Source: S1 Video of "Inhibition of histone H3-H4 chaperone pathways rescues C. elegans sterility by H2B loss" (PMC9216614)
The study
The authors delete histone H2B genes expressed in the worm germline and early embryo, run a genetic screen in these animals, and study the genes it points to. One is unc-85, which encodes one of two worm versions of Asf1, a chaperone that carries histones H3-H4. The screen allele changes a conserved glycine in its histone chaperone domain to arginine (G111R).

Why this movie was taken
To compare normal and mutant UNC-85 in living early embryos. Left, UNC-85::GFP; right, UNC-85(G111R)::GFP, both GFP knock-ins at the gene itself. The only signal is GFP, shown as a heatmap (dark blue low, through purple and orange to yellow high); no colour scale is printed, and it is not stated whether both panels use the same display range. Filming starts at the one-cell stage, by spinning disk confocal with a 100x objective, one frame per minute, 40 frames. The authors set time 0 at the first meeting of the pronuclei, but no clock or scale bar is visible in the frames supplied.

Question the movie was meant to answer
Where in the early embryo is UNC-85 found over time, and does the G111R change make any difference to its amount or distribution?

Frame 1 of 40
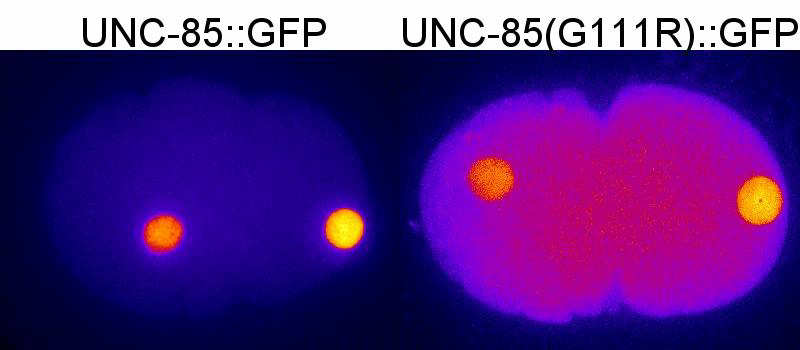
These are two one-cell C. elegans embryos, each with an oocyte and a sperm pronucleus that must meet, enter mitosis together and start the rapid early divisions. Each S phase needs new nucleosomes. Work in other organisms shows that Asf1 binds newly made H3-H4, helps bring it into the nucleus and passes it to chaperones that deposit it on DNA. The movie asks whether G111R changes how much UNC-85 is present or where it resides.

Both zygotes are still in pronuclear migration. Their pronuclei are far apart, and the mutant's paired mid-embryo indentations are the pseudocleavage furrow, a transient actomyosin constriction of this stage. By the usual anterior-left orientation, the cortical pronucleus is probably paternal and the inner one maternal, travelling toward it.

Wild-type UNC-85 is strongly concentrated in both pronuclei, with little in the cytoplasm. UNC-85(G111R) still enters pronuclei, but its cytoplasm is much brighter relative to them, suggesting weaker nuclear import or retention, perhaps from poorer histone binding. Alternatively, scarce mutant protein shown on a stretched scale would exaggerate cytoplasmic signal and autofluorescence. Its graininess fits that: at equal displayed brightness, mutant pronuclei vary several times more from point to point, so the panels probably differ in scaling and their brightness cannot be compared directly. In both embryos the cortical pronucleus is brighter, though focus could contribute.

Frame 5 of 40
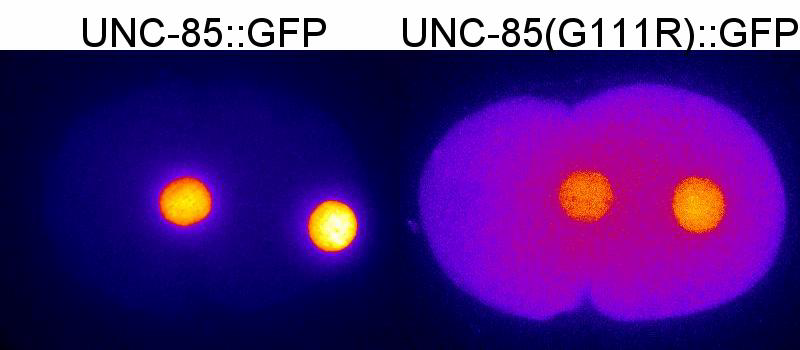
Both zygotes are bringing their pronuclei together while these swell through nuclear import. In the mutant, the maternal-side pronucleus creeps at first, then covers more ground in the last minute than in the previous three together. Such acceleration is known from dynein pulling along the sperm asters' microtubules, unlabelled here. The presumed paternal pronucleus moves steadily off the cortex. The wild-type pronuclei have barely converged, so this embryo is probably slightly younger.

Wild-type UNC-85 rises in both pronuclei, most in the initially dimmer inner one, even as they enlarge and the cytoplasm darkens. This opposite change suggests net import from a cytoplasmic pool rather than bleaching alone, and fits histone supply for the S phase known to occur around now. UNC-85(G111R) does not become more concentrated: the inner pronucleus stays level and the cortical one dims slightly. Yet each grows by about half or more in volume, so its mutant protein content still rises and import continues; it only keeps pace with dilution, where wild type outpaces it. The fading mutant cytoplasm could reflect this import, bleaching or both.

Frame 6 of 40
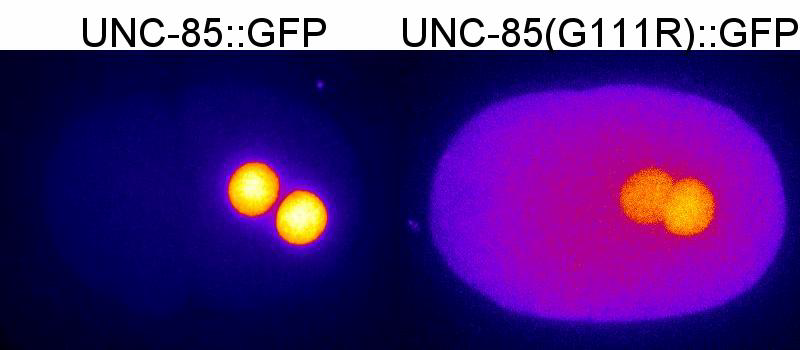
The maternal-side pronuclei make their fast final run, bringing the pairs together in the posterior half by the presumed orientation. In both embryos this pronucleus travels much farther in the minute than its partner, as expected if dynein hauls it along microtubules from the centrosomes attached to the sperm pronucleus. The mutant pronuclei now overlap in projection, probably meeting, while a thin gap remains between the wild-type pair. The wild-type embryo therefore lags by a minute or less, and G111R does not block migration. The mutant's pseudocleavage furrow has relaxed, consistent with the fall in cortical actomyosin contractility known around meeting.

Wild-type UNC-85 in the maternal-side pronucleus has nearly caught up with its partner, so both genomes enter the union with similar chaperone pools, although a focus shift could contribute. UNC-85(G111R) shows no comparable rise and remains substantially cytoplasmic, with its maternal-side pronucleus still dimmer, supporting weaker nuclear accumulation without identifying whether import or retention fails.

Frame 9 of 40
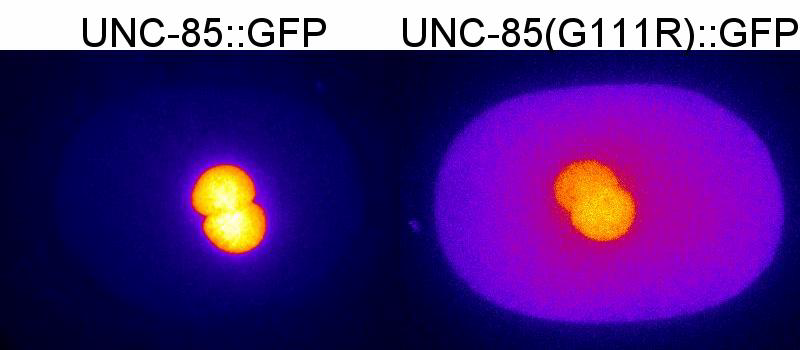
The joined pronuclei now centre and rotate in both embryos, preparing the first mitosis. The wild-type pair meets first, within a minute, then moves anteriorly (by the presumed orientation) and does most of its turning in the last minute, ending within about 20 degrees of crosswise. The mutant pair travels fastest at first, slows near mid-embryo and also turns, but is only about halfway to crosswise, so G111R does not stop either movement and its slight lead at meeting has gone. In this species centrosomes flank the junction between the pronuclei, so turning the pair across the embryo brings them toward the long axis, where the spindle will form. Dynein pulling on astral microtubules is the known driver.

All four pronuclei keep sharp borders, so their envelopes still retain UNC-85. The wild-type pair swells by roughly a tenth in area while UNC-85 stays high, implying continued import; overlap hides any growth of the mutant pair. Wild-type UNC-85 fills the nucleoplasm without outlining chromosomes, as expected for a mobile chaperone pool. UNC-85(G111R) stays level or rises slightly in pronuclei while its cytoplasm fades slightly, so some import probably persists, though bleaching and overlapping pronuclei could contribute; the cytoplasmic fraction remains conspicuous.

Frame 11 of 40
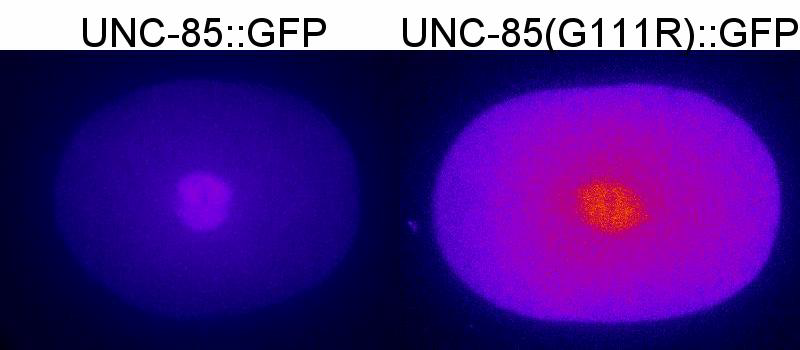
Both zygotes enter their first mitosis: the pronuclear envelopes become permeable and the imported UNC-85 escapes. Wild-type pronuclei lose about half their excess over the cytoplasm in the first minute while stacked across the embryo, showing that rotation is essentially complete; by the second minute only a faint central cloud remains and the whole cytoplasm has brightened. This reciprocal change shows redistribution, not just bleaching or degradation. One pronucleus initially retains more, through uneven leakage or focus.

The mutant pair opens in the same one-minute interval and leaves a hazy, spindle-shaped cloud elongated along the embryo axis, probably the forming spindle region. Its two-lobed outline goes sooner, but the pronuclei already overlapped in projection, and about a third of its excess remains by the second minute against about an eighth in wild type, so neither embryo is clearly ahead. Its cytoplasm changes little, as expected when less UNC-85 was concentrated in the pronuclei.

A small darker centre, clear in the wild-type cloud and faint in the mutant's, probably marks condensed chromosomes. Neither protein visibly coats them, suggesting that most UNC-85 is soluble in mitosis. The residual cloud could reflect slow mixing, organelle exclusion or trapping: in this embryo even dextrans gather in the former nuclear area after the envelope opens [PMC9273622].

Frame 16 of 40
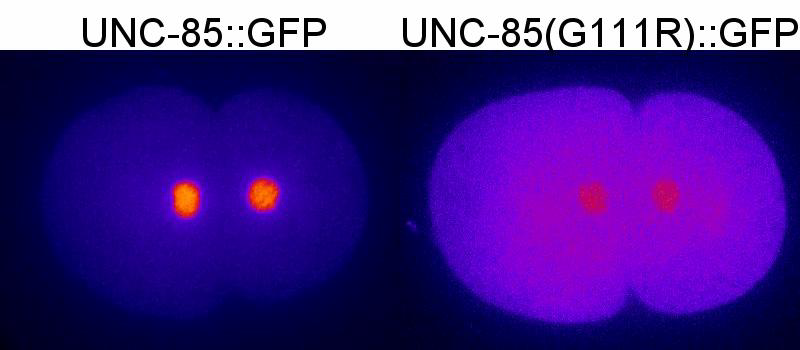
Both embryos finish their first mitosis and rebuild nuclei, which promptly recapture UNC-85. The central clouds fade within two minutes until hardly any signal, and in wild type none, marks chromosomes or spindle; this fits a pool mixing out of the old nuclear space, though loss of a trapping or organelle-free spindle region would look alike. A minute later, wild-type UNC-85 appears on two bars shaped like separated chromosome sets as cleavage furrows ingress. It then brightens steeply while the bars round into nuclei and the cytoplasm darkens, suggesting import through re-forming envelopes, though some early chromatin binding is possible. This restores the chaperone before the next S phase; replication in these embryos is reported to begin in late telophase, on still-condensed chromosomes [PMC4521082].

UNC-85(G111R) is barely detectable in its nuclei at first; they then enlarge but stay only modestly above the cytoplasm. Its furrow is at least as advanced, so delayed mitotic exit is an unlikely cause; weak import or retention fits better. Both furrows leave a larger presumed anterior cell, AB, and smaller P1, supporting the assumed orientation.

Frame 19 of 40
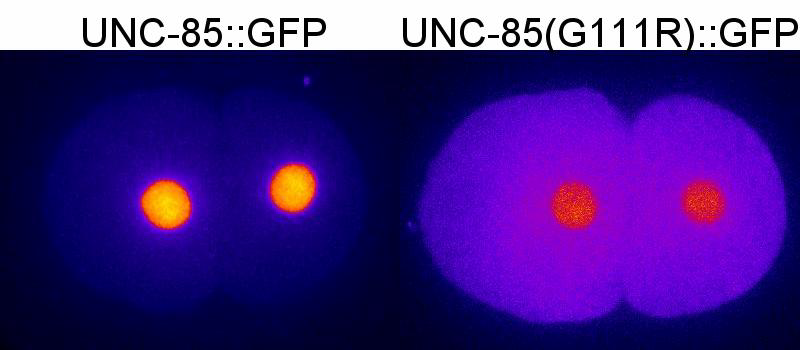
Both embryos are now at the two-cell stage in interphase, and their nuclei are filling by import just as the next S phase is known to begin. Wild-type AB and P1 nuclei round up and widen roughly one and a half times, so their volume grows severalfold, yet UNC-85 still becomes more concentrated, fastest in the first two minutes, while the cytoplasm darkens. Dilution by swelling is therefore outpaced by uptake, and the even nucleoplasmic signal fits a mobile chaperone pool.

UNC-85(G111R) nuclei enlarge similarly and now rise clearly above the cytoplasm, which dims slightly. The mutant protein can therefore accumulate after mitosis, making a complete import block unlikely; inefficient import or poor retention, perhaps through weak histone binding, remains plausible because much stays cytoplasmic.

Sister nuclei move apart from the new cell boundary in both embryos, P1's farther, probably drawn by their centrosomes. AB's nucleus is becoming slightly larger than P1's, plausibly reflecting its bigger cytoplasmic supply.

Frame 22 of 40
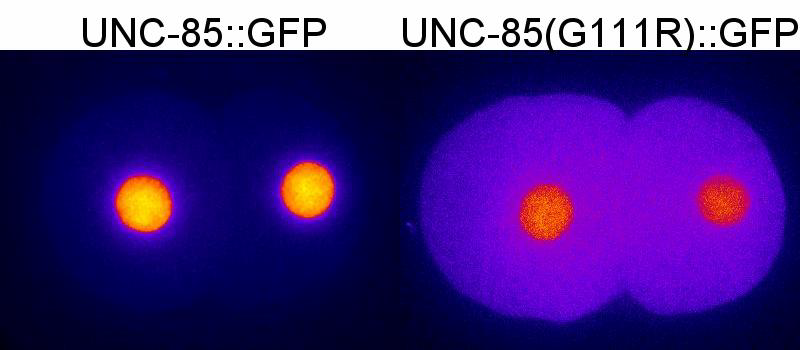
AB and P1 remain in interphase, with nuclei still importing and swelling as cells in which DNA replication is known to follow mitosis almost at once. Wild-type nuclei widen by roughly an eighth and hold their UNC-85 concentration, varying only by frame-to-frame flicker, while the cytoplasmic signal falls to about half its mitotic level. Uptake now roughly matches dilution, perhaps because the importable pool is running low; how much of the remaining cytoplasmic signal is UNC-85 rather than autofluorescence or haze is unknown.

UNC-85(G111R) nuclei widen about as much and also brighten, AB's more than P1's, as their cytoplasm dims slightly. Net accumulation therefore continues, which bleaching cannot explain, but much protein still stays outside, so slow import or leaky retention remains likely.

In both embryos the AB nucleus moves toward its cell's centre, while P1's passes posterior of its own, probably because P1's centrosomes experience unequal cortical pulling. No nucleus has released its UNC-85, so envelopes remain intact.

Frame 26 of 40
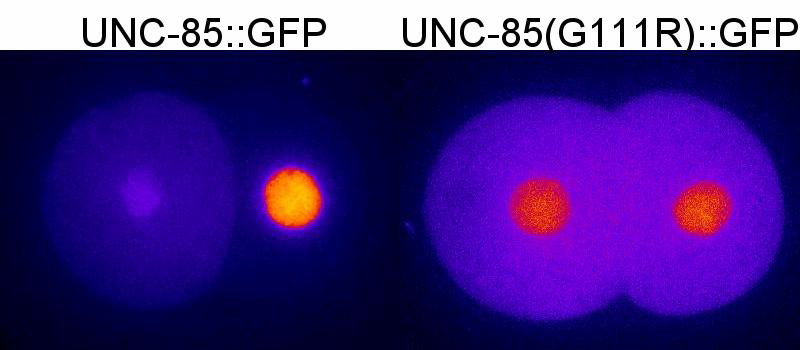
AB now enters mitosis ahead of its sister P1 in the wild type. AB's envelope becomes permeable, so its nucleus loses most of its UNC-85 within a minute and is a faint cloud by the next, while its cytoplasm brightens. P1's nucleus stays full and its cytoplasm dark, so the membrane between the cells blocks detectable mixing. AB's lead is known to come partly from its larger size [PMC7972452], with polarity-dependent mitotic regulators and a slower, replication-checkpoint-delayed P1.

The G111R embryo, which opened its pronuclei in the same minute as wild type, still has both nuclei intact, so its AB is already more than a minute late. Slow replication from poor histone delivery could do this, but temperature or light damage in a single embryo could too. Its nuclei keep swelling; P1 brightens to match AB, whose earlier rise does not last, so that gain was partly flicker or focus.

Both P1 nuclei return toward their cell's centre, probably by centrosome-based centring before division.

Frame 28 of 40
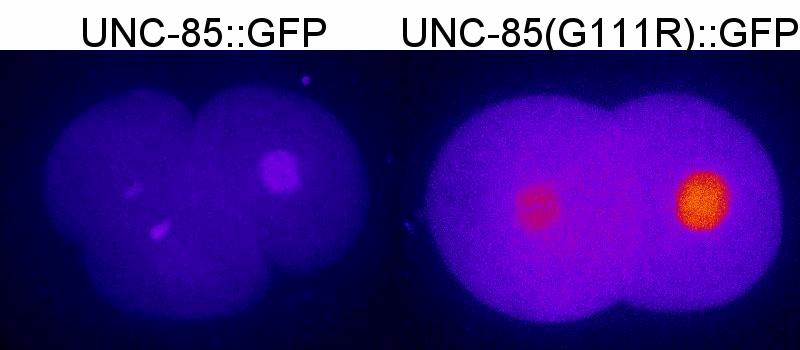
Wild-type AB finishes mitosis as P1 enters it. AB's cloud fades, then UNC-85 appears on two short bars, probably separated chromosome sets, as the cell outline indents. It repeats the first division's early recapture, before the nuclei round up. The chromosome sets separate across the embryo but at a slant. One daughter bulges posteriorly beneath P1, which shifts to the opposite side, as known when the eggshell forces AB's spindle to skew. That daughter is probably ABp, its sister ABa. P1 holds its UNC-85 for one minute, then loses most of it in the next as its cytoplasm brightens, so its envelope opens about three minutes after AB's.

Mutant AB now starts mitosis: its nucleus dims slightly, then clearly, and dark bands inside probably mark condensing chromosomes. That is two to three minutes after wild-type AB, although both embryos opened their pronuclei in the same minute. G111R P1 keeps its nuclear pool, so the AB-before-P1 order survives; one embryo cannot prove the mutation causes the delay.

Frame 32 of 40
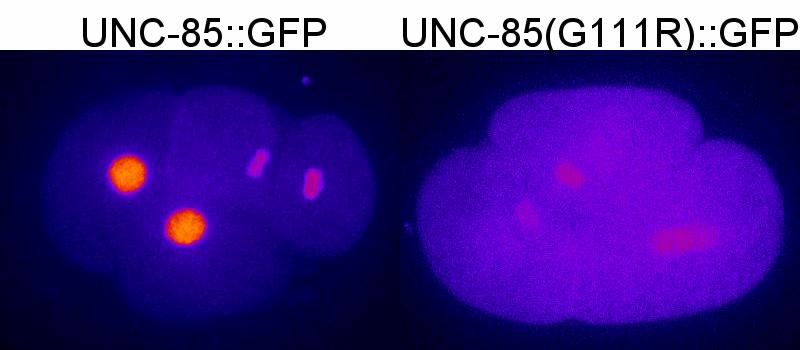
Wild-type AB daughters enter interphase and reload their nuclei with UNC-85: bars brighten, round up and swell within about three minutes while the cytoplasm darkens. P1's released UNC-85 forms a cloud along the embryo axis, disperses, then reappears on two chromosome sets as a furrow cuts off EMS from a smaller P2. The recapture cycle thus also runs in the germline lineage.

Mutant AB divides crosswise. One daughter, probably ABp, slides posteriorly over P1, which shifts aside; its mirrored side probably reflects how the embryo lies. UNC-85(G111R) returns only faintly to the new sets, far less than wild type one minute after their first appearance. P1 then opens its envelope, leaving an axial cloud.

Mutant AB and P1 each run about three minutes late, yet AB's mitosis and the gap between the cells match wild type, so the lag lies mainly in interphase. Severe replication defects are known to widen that gap, so a mild or general slowing is likelier.

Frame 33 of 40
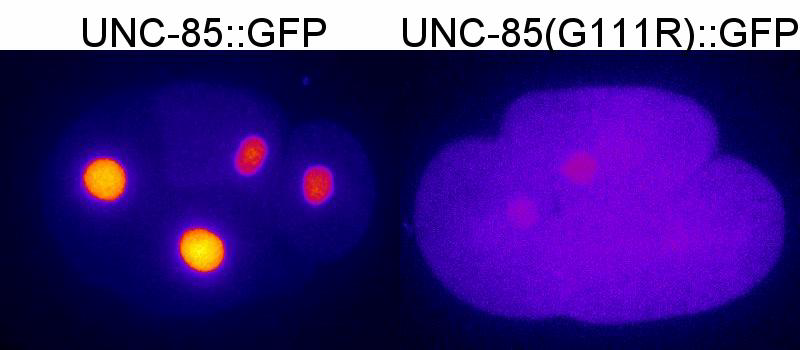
Wild-type EMS and P2 enter interphase and rebuild their nuclei. Their short chromosome bars become plump ovals within a minute, and UNC-85 climbs sharply inside while the surrounding cytoplasm darkens, as expected for import through newly sealed envelopes. ABa and ABp, a few minutes ahead, still gain UNC-85 while their nuclei widen by roughly a seventh, so uptake outpaces dilution. This refilling probably supports the S phase known to follow almost at once. ABp's nucleus looks slightly brighter than ABa's, but focus could explain that. Sister nuclei move apart in both lineages, probably drawn by their centrosomes.

Mutant AB daughters also round up their nuclei, so G111R does not block nuclear re-formation. Yet UNC-85(G111R) stays only slightly above the cytoplasm, at a stage when wild-type EMS and P2 nuclei already stand out strongly; poor import or retention still fits. P1's axial cloud nearly vanishes, suggesting that its released protein mixes through the cytoplasm as mitosis proceeds. With most signal dispersed again, the mutant embryo is over a quarter dimmer than in its first mitosis, whereas wild type regained its full dispersed level at its second. Fading autofluorescence, selective loss of mutant protein or stronger illumination of this embryo could explain that.

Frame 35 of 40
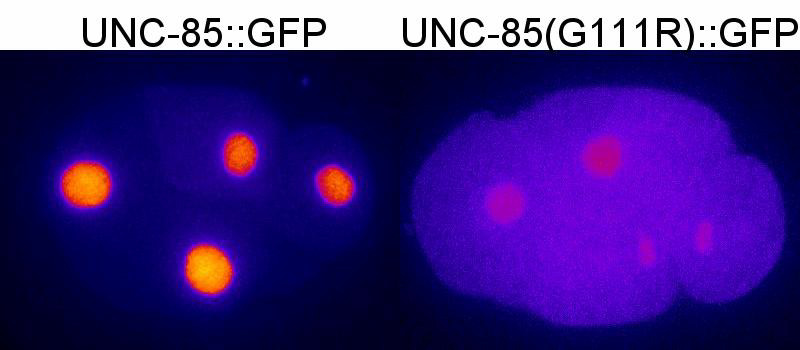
Mutant P1 now completes mitosis. After UNC-85(G111R) disperses, it returns to two narrow bars, probably the separated chromosome sets, while a furrow cuts off EMS from the smaller P2. Wild-type P1 reached this point about three minutes earlier, so the mutant's lag persists without growing. The mutant AB daughters' nuclei swell and gain some UNC-85(G111R), so import continues, but much protein remains cytoplasmic two minutes on. Their cells flatten together as the notches beside ABp become shallower, consistent with loss of mitotic rounding.

Wild-type EMS and P2 nuclei keep filling, brightening as they enlarge and move apart. ABa and ABp instead dim progressively while their nuclei widen. Uptake may have fallen behind dilution as the importable cytoplasmic pool runs low, as in AB's earlier plateau, but focus or bleaching would look the same. Their sharp borders and dark cytoplasm show that UNC-85 is not escaping through opened envelopes.

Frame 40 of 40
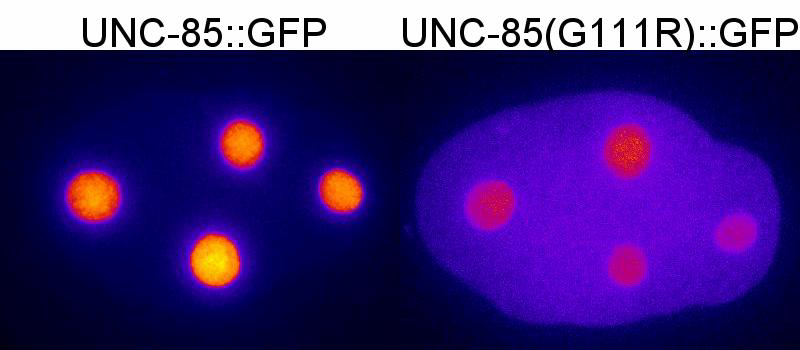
All cells of both four-cell embryos are now in interphase, with UNC-85 stored in nuclei whose envelopes stay closed. Wild-type EMS and P2 nuclei round up, swell and brighten to about ABa's level, as EMS's faint cytoplasmic remainder drains. ABp brightens again while ABa does not, a divergence that simple bleaching cannot explain and that focus or unequal uptake could.

Mutant EMS and P2 turn their chromosome bars into round nuclei within about two minutes, then enlarge and move apart, while the cleavage notches flatten as the cells press together. Their nuclear UNC-85(G111R) nevertheless stays only modestly above the cytoplasm. ABp, then ABa, accumulates more, showing slow net import.

Across three divisions, of the zygote, AB and P1, G111R thus shifts the nuclear-cytoplasmic balance without abolishing nuclear entry. Poor import or histone-dependent retention remains possible, and total amounts cannot be compared without a known shared scale.

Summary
UNC-85 cycles with the nuclear envelope: import concentrates it in nuclei during interphase, mitosis releases it, and new nuclei recapture it. This probably helps supply histones for each rapid S phase, although neither histones nor replication are labelled.

Counting frame 1 as 0 min, the pronuclei migrate and meet by about 5-6 min, then centre and rotate by 8 min. Envelopes become permeable by 9-10 min, and UNC-85 spreads through the cytoplasm. By 15 min, cleavage forms AB and P1, whose nuclei refill and swell until about 23 min. Wild-type AB releases UNC-85 at about 24 min and P1 about three minutes later. By 31 min UNC-85 has returned to P1's separating chromosome sets, and by 39 min it is concentrated in four interphase nuclei.

The G111R embryo completes the same divisions. Its pronuclei open in the same minute as wild type, but its nuclei fill less relative to cytoplasm, and its second-round mitoses start about three minutes late.

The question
The movie clearly shows where wild-type UNC-85 resides: in nuclei during interphase (frames 1, 9, 22, 40), dispersed in mitosis (frames 11 and 26), and back on late-mitotic chromosome sets or their newly forming nuclei (frames 16 and 32). When dispersed again at the second mitoses it regains its earlier cytoplasmic level, so the visible pool is largely reused rather than lost.

G111R lowers nuclear enrichment relative to cytoplasm at comparable stages, most clearly in frames 9, 22 and 40, without abolishing nuclear entry or mitotic release. Autofluorescence on a stretched scale could exaggerate this difference.

The amount is not measured directly. At equal displayed brightness the mutant signal is about four times noisier (as variance), so the panels probably use different scaling and the mutant protein is probably scarcer, provided exposures matched. The mutant's dispersed signal also falls by over a quarter between mitoses, through fading autofluorescence, protein loss or different illumination. The movie therefore answers the question partly, and with only one embryo per genotype.

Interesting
1. Wild-type UNC-85 returns to bar-shaped chromosome sets before nuclei round up (frames 14-16 and 32), while G111R returns weakly. This could mean early chromatin binding or import through re-forming envelopes. The timing is clear, the cause uncertain. Imaging every few seconds with histone, envelope and NLS reporters, plus photobleaching, could separate them.

2. The G111R embryo lengthens its two-cell interphase, yet AB's mitosis and the AB-P1 gap match wild type (frames 22-35). Slow replication from poor histone supply is possible, but so are temperature, light damage or chance. I am confident of the delay in this embryo only; the paper's S4 movie of an unc-85 mutant that also lacks H2B genes ends too early to test it. Timing many temperature-controlled embryos with a PCNA reporter, with and without checkpoint depletion, would test it.

3. The presumed paternal pronucleus starts brighter in both embryos, and the wild-type maternal one catches up by about frame 6. Histone HIS-74 in the S4 movie shows no such paternal excess, so this is not a general feature of pronuclear proteins. Paternal chromatin might retain more UNC-85, or the pronuclei might differ in import; focus remains a moderate concern. Z-stacks with a neutral NLS reporter and photobleaching in each pronucleus could distinguish these.

